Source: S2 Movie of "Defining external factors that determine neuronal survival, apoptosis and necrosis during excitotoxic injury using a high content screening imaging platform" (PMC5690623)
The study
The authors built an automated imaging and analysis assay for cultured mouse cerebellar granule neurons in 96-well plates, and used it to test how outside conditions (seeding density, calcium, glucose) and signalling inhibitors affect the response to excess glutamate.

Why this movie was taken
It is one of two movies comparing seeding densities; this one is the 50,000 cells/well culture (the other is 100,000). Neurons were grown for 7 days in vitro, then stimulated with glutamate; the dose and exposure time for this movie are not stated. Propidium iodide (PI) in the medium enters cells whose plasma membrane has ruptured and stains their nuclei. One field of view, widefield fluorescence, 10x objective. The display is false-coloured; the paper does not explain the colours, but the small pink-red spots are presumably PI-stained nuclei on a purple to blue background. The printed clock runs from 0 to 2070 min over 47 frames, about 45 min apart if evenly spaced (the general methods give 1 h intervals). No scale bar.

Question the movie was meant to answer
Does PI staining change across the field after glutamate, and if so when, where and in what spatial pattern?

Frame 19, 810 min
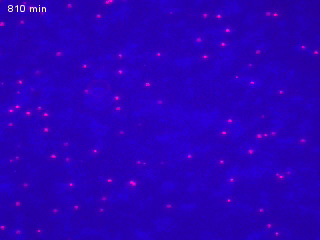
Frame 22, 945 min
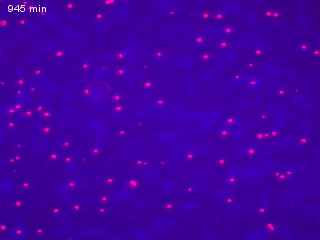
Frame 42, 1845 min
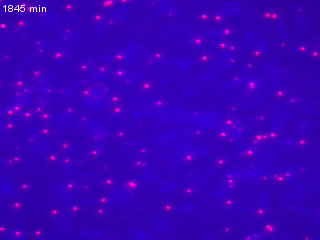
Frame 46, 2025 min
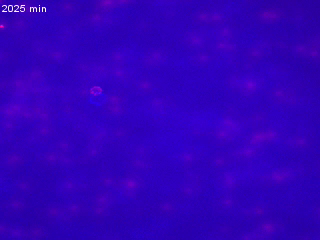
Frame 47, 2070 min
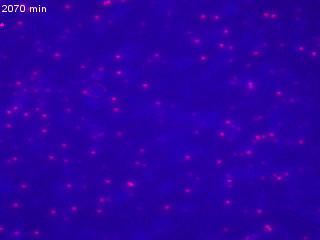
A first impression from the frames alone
A late second rise made almost entirely of faint PI sites, while bright corpses stay at about 80. Seen: bright, compact nuclei rise early and stay at about 80 from 765 min. Total sites then climb from about 117 at 1620 min to about 143 at 1800 min and roughly 165 at 2070 min, and nearly all newcomers are faint. Many hold a low plateau for hours, so they are not simply neurons caught midway through filling. At 2070 min the established corpses look dimmer, so brighter display does not explain the new sites. Known: PI signal depends on accessible nucleic acid, and degraded late-apoptotic nuclei can bind less. Inference: two death programmes or two cell classes may act in sequence, with early necrosis-like rupture of a vulnerable minority followed by late apoptosis with secondary permeability, glial death or fragmentation. Simple depletion of one vulnerable pool does not predict a second rise of a different brightness class.

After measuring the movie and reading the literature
Late wave of faint dying neurons after glutamate
In one culture, after a long lull, several dozen more neurons began to take up a death dye but mostly stayed faint, and in 28 of 34 of them a blue signal (probably a DNA stain) had already begun to sharpen, which fits, but does not prove, apoptotic cells that later become leaky.

What cannot be decided comes first. There is one field, no unstimulated movie, no stated dose, and no apoptosis marker. Neither the cause of the late staining nor the way the early cells died was tested.

What is seen is a second bout of staining. Propidium-stained sites rise from 29 to 83 in nine frames, creep to 113 by frame 37, then reach 149 at frame 42, while strongly stained corpses stay near 70. Of 24 confirmed sites starting in frames 37-42, 18 stayed faint and none became bright; starting from frame 30 it is 28 faint and one bright of 41. Steady corpse brightness, spot width and the size of a floating ring exclude focus and gain as the reason. Frame 47 is weaker: its corpses are about 40% dimmer, focus has shifted, and 22 sites are seen only there.

The plateau claim is mixed. Faint mid-movie sites hold steady, whereas 23 of 29 late ones were still gaining at frames 41-43, and 17 of 29 again at frame 47. Brightness has two modes with a bridge between them, so slow filling remains a serious rival.

Most newcomers are cells: they sit on blue-positive spots before any red appears. Blue is probably Hoechst, an inference. Compared with each cell's own baseline, fine blue rose before PI onset in 28 of 34 late sites, 16 of them clearly beyond controls, and after onset in 32 of 34, at every filter scale tried. Bleed-through is unlikely, since older faint sites with similar red lack the excess. Condensation followed by leak would produce this.

But three results went against a two-programme reading. Mid-movie sites that became bright also sharpened after onset, 7 of 7. Mid-movie faint sites barely did so beforehand, 11 of 18. Old bright corpses carry strong blue as well. Faintness therefore does not by itself mark a death route.

S2 Fig B, opened and zoomed, shows this field, and its 20 h panel already contains the newcomers without comment. By eye its panels match frames 30 min apart, so the printed clock is probably 1.5 times too long and the rise falls at 18-23 h. The authors report mainly apoptosis at this density and untreated wells mostly viable at 24 h. The nearest other paper opened, PMC4000995, already describes secondary necrosis of apoptotic granule neurons. What is left as new is only the per-cell timing and brightness in one field. Secondary necrosis is the best single reading, at about even odds.

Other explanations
1. One death route with a long tail and slow or incomplete filling. For: intermediate values bridge the modes; blue sharpening occurs in bright-filling sites too; 23 of 29 late sites were still gaining at f41-43. Against: the onset rate rises about sevenfold after a lull; mid-movie faint sites do hold a plateau. 35%.
2. Non-glutamate cause (culture age, medium, light). For: no untreated movie; the wave death of dense wells also occurs without glutamate. Against: 0 uM wells stay mostly viable to 24 h (Fig 4A). This is about cause and can coexist with 1 or the main reading; about 25% as the main cause.
3. Focus, gain or display artefact. Against: steady ring, flux and width. Under 5% for f37-f43; perhaps 30% for the f47-only sites.
4. Fragments or debris of early corpses. Against: nearest older site at 14 px v 9.4-13.8 expected at random, so if anything farther; prior blue signal. 5-10%; a few clumps could be fragments.
5. Glia or another cell class. No marker; spot width is the same but resolution is too low to decide. About 10%.

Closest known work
PMC5690623 (source, opened): same cells and field; mainly apoptotic death at this density. It does not separate PI sites by brightness or onset.
PMC4000995 (opened at passages): nearest other paper; a review stating secondary necrosis in cerebellar granule neurons undergoing apoptosis after low-dose glutamate (citing Schwab 2002, not opened). Same cell and proposed end stage; no single-cell PI time course in the passages read.
PMC2836363 (opened at passages): NMDA in rat granule neurons, late degeneration at 8-24 h, LDH release read as necrosis and secondary necrosis; bulk assay. It cites Ankarcrona 1995 ('a succession of necrosis or apoptosis'), not opened.
Left as new: the per-cell timing and brightness in one field. Eight searches, judged by title and abstract, found no match for a faint late PI class.

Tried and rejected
Focus drift, gain change and noise peaks: rejected for f37-f43. Fragments beside corpses: nearest-neighbour test negative. Clustering of late sites: not different from random (17.1 v 14.7-22.1). Ring fits before f34 were unreliable and unused. An earlier look at coarse blue without each cell's own baseline seemed flat; with baselines it rises weakly. The idea that blue sharpening is special to faint sites was tested and failed. The claim that late sites were all still filling at the end was also too strong: 17 of 29 at f47. Early sites (f5-11) could not be tested for prior condensation, for lack of earlier baseline frames. S1 brightness classes were not compared because display scaling differs.

